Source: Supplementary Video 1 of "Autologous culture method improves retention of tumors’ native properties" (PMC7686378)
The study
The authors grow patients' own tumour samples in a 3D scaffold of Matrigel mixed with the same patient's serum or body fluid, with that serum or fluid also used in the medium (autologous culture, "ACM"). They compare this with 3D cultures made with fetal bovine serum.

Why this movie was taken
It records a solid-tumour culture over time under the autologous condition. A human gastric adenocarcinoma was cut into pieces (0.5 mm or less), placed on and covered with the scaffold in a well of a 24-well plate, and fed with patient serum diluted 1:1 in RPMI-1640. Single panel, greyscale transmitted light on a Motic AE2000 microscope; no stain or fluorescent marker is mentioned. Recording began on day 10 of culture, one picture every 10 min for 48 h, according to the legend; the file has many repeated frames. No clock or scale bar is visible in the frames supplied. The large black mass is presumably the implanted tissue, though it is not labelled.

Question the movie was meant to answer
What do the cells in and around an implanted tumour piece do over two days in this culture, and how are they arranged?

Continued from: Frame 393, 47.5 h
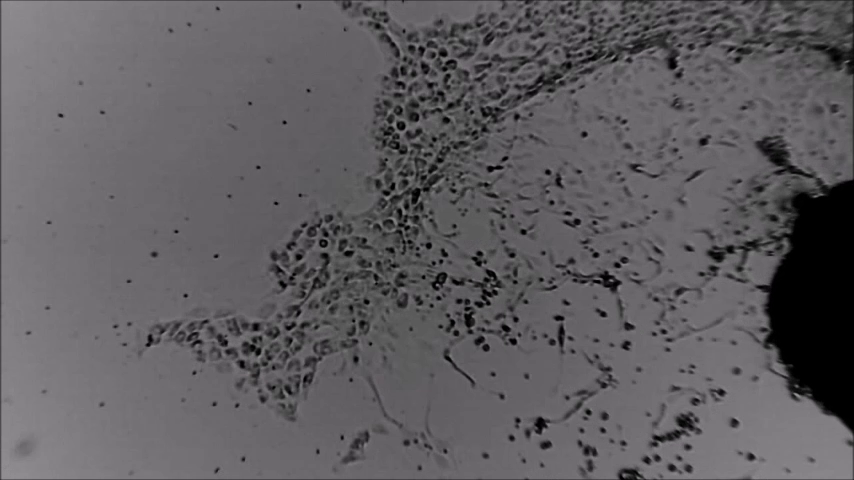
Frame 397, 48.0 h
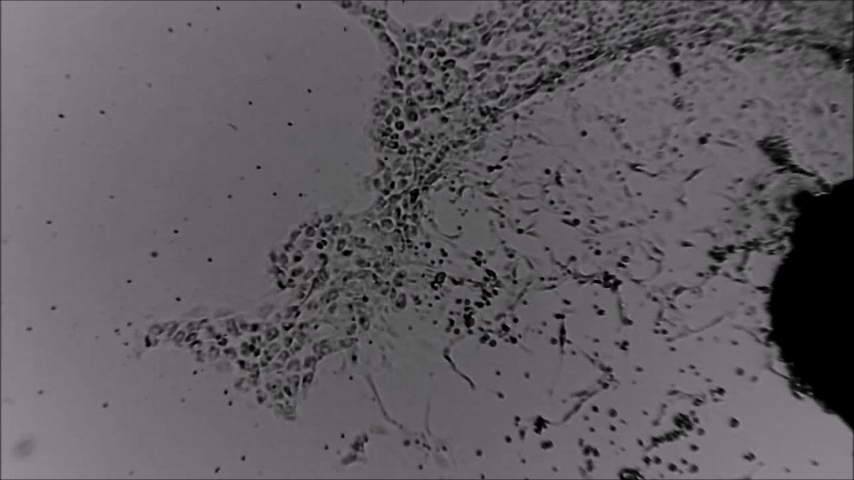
The migrating sheet is nearly unchanged in this last half hour, while the slender cells between it and the explant keep reshaping, as before. The long curved strand shortens slightly at its explant-facing end as its faint fan fades, but its opposite end stays in place. The process anchored on the explant persists and is a little clearer, so a gap remains between the two. This supports my view that the link is provisional; probably one end is losing adhesion and retracting, though focus could hide a thin contact.

Nearby, a rounded cell becomes spindle-shaped, and the dark body below a clump now looks joined to the process above it. Both fit actin-driven shape change in living stromal or immune cells.

Ahead of the sheet, a few specks shift in different directions while most stay fixed, so the field is not drifting. The explant recedes only slightly, if at all. No division falls in this last interval. The movie ends with migration well supported, tension supported by the breaks and recoils, and growth shown by occasional divisions in the sheet, though how much it adds to the advance is unmeasured.

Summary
This gastric tumour explant sends out a cohesive, epithelial-like sheet whose fronts migrate in diverging directions, with a looser layer of cells left between sheet and tissue. The sheet was already established at 0 h (culture day 10). The blunt lobe then moved roughly 15 cell diameters past mostly stationary specks, at about 0.4 cell diameters per hour over the first 18 h and 0.3 afterwards, and its cells stayed joined. Its tip narrowed to a file by 18.4 h, and its marginal row tore at about 31 h. The neighbouring lobe opened a pale space at 14.9 h, closed it by 22.3 h, grew slim fingers around 22–25 h and absorbed some into a smoother edge by 44.1 h. The explant and arched band meanwhile shifted away, the explant nearly as far as the blunt lobe advanced, probably pulled by the far outgrowth, although yielding matrix may contribute. The intervening layer thinned, then opened into rounded spaces bordered by stretched cells, most obviously from 34.9 h. Slender, probably stromal or immune, cells kept losing and rebuilding contacts there until 48.0 h. Cells in the sheet occasionally rounded up and divided, most clearly at 24.8–25.3, 38.4 and 43.6 h.

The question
The movie answers this largely. It clearly shows the arrangement: a packed, polygonal sheet with pointed lobes outside, a compact arched band along its inner margin, and a sparse zone of flat, slender and rounded cells beside the explant (0.0, 25.3 and 48.0 h). It also shows what the outer cells do: they migrate together, remake their fronts, stay attached and sometimes divide (18.4, 25.3 and 38.4 h), while inner cells stretch, retract and reconnect (37.9 and 48.0 h). It does not show cell identity, the rate of proliferation or death, or events inside the opaque explant. The file holds only 111 distinct pictures, about 26 min apart if they span 48 h, so some divisions may be missed and speeds rest on the stated duration. Without an FBS movie, it cannot show that patient serum causes any of this.

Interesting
1. The explant kept receding at a similar pace as its visible links to the near sheet broke and re-formed. These links may be weak restraints, with the far outgrowth supplying the pull. I am confident of the movement, moderately of traction. Embedded beads, laser cuts of the far sheet or links, and myosin inhibition could separate traction from matrix yielding.

2. Fingers formed, merged and were replaced while the sheet stayed joined, and cells divided within and at the edge of its lobes. Leadership may be a temporary role; in other epithelia, followers pull on future leaders before these protrude (PMC6110746). I am confident of the remodelling and of a few divisions, less so of leader switching. Sparse nuclear labelling with tracking, E-cadherin imaging and adhesion blocking would test leadership; EdU or a division blocker would show how much growth adds to the advance.

3. The layer behind the sheet became a network of living, branching cells. They may be fibroblasts or macrophages that carry tension or digest matrix. I am confident of the shape changes, but identity and function are guesses. Cytokeratin, vimentin and CD68 staining, plus protease inhibition, would help.

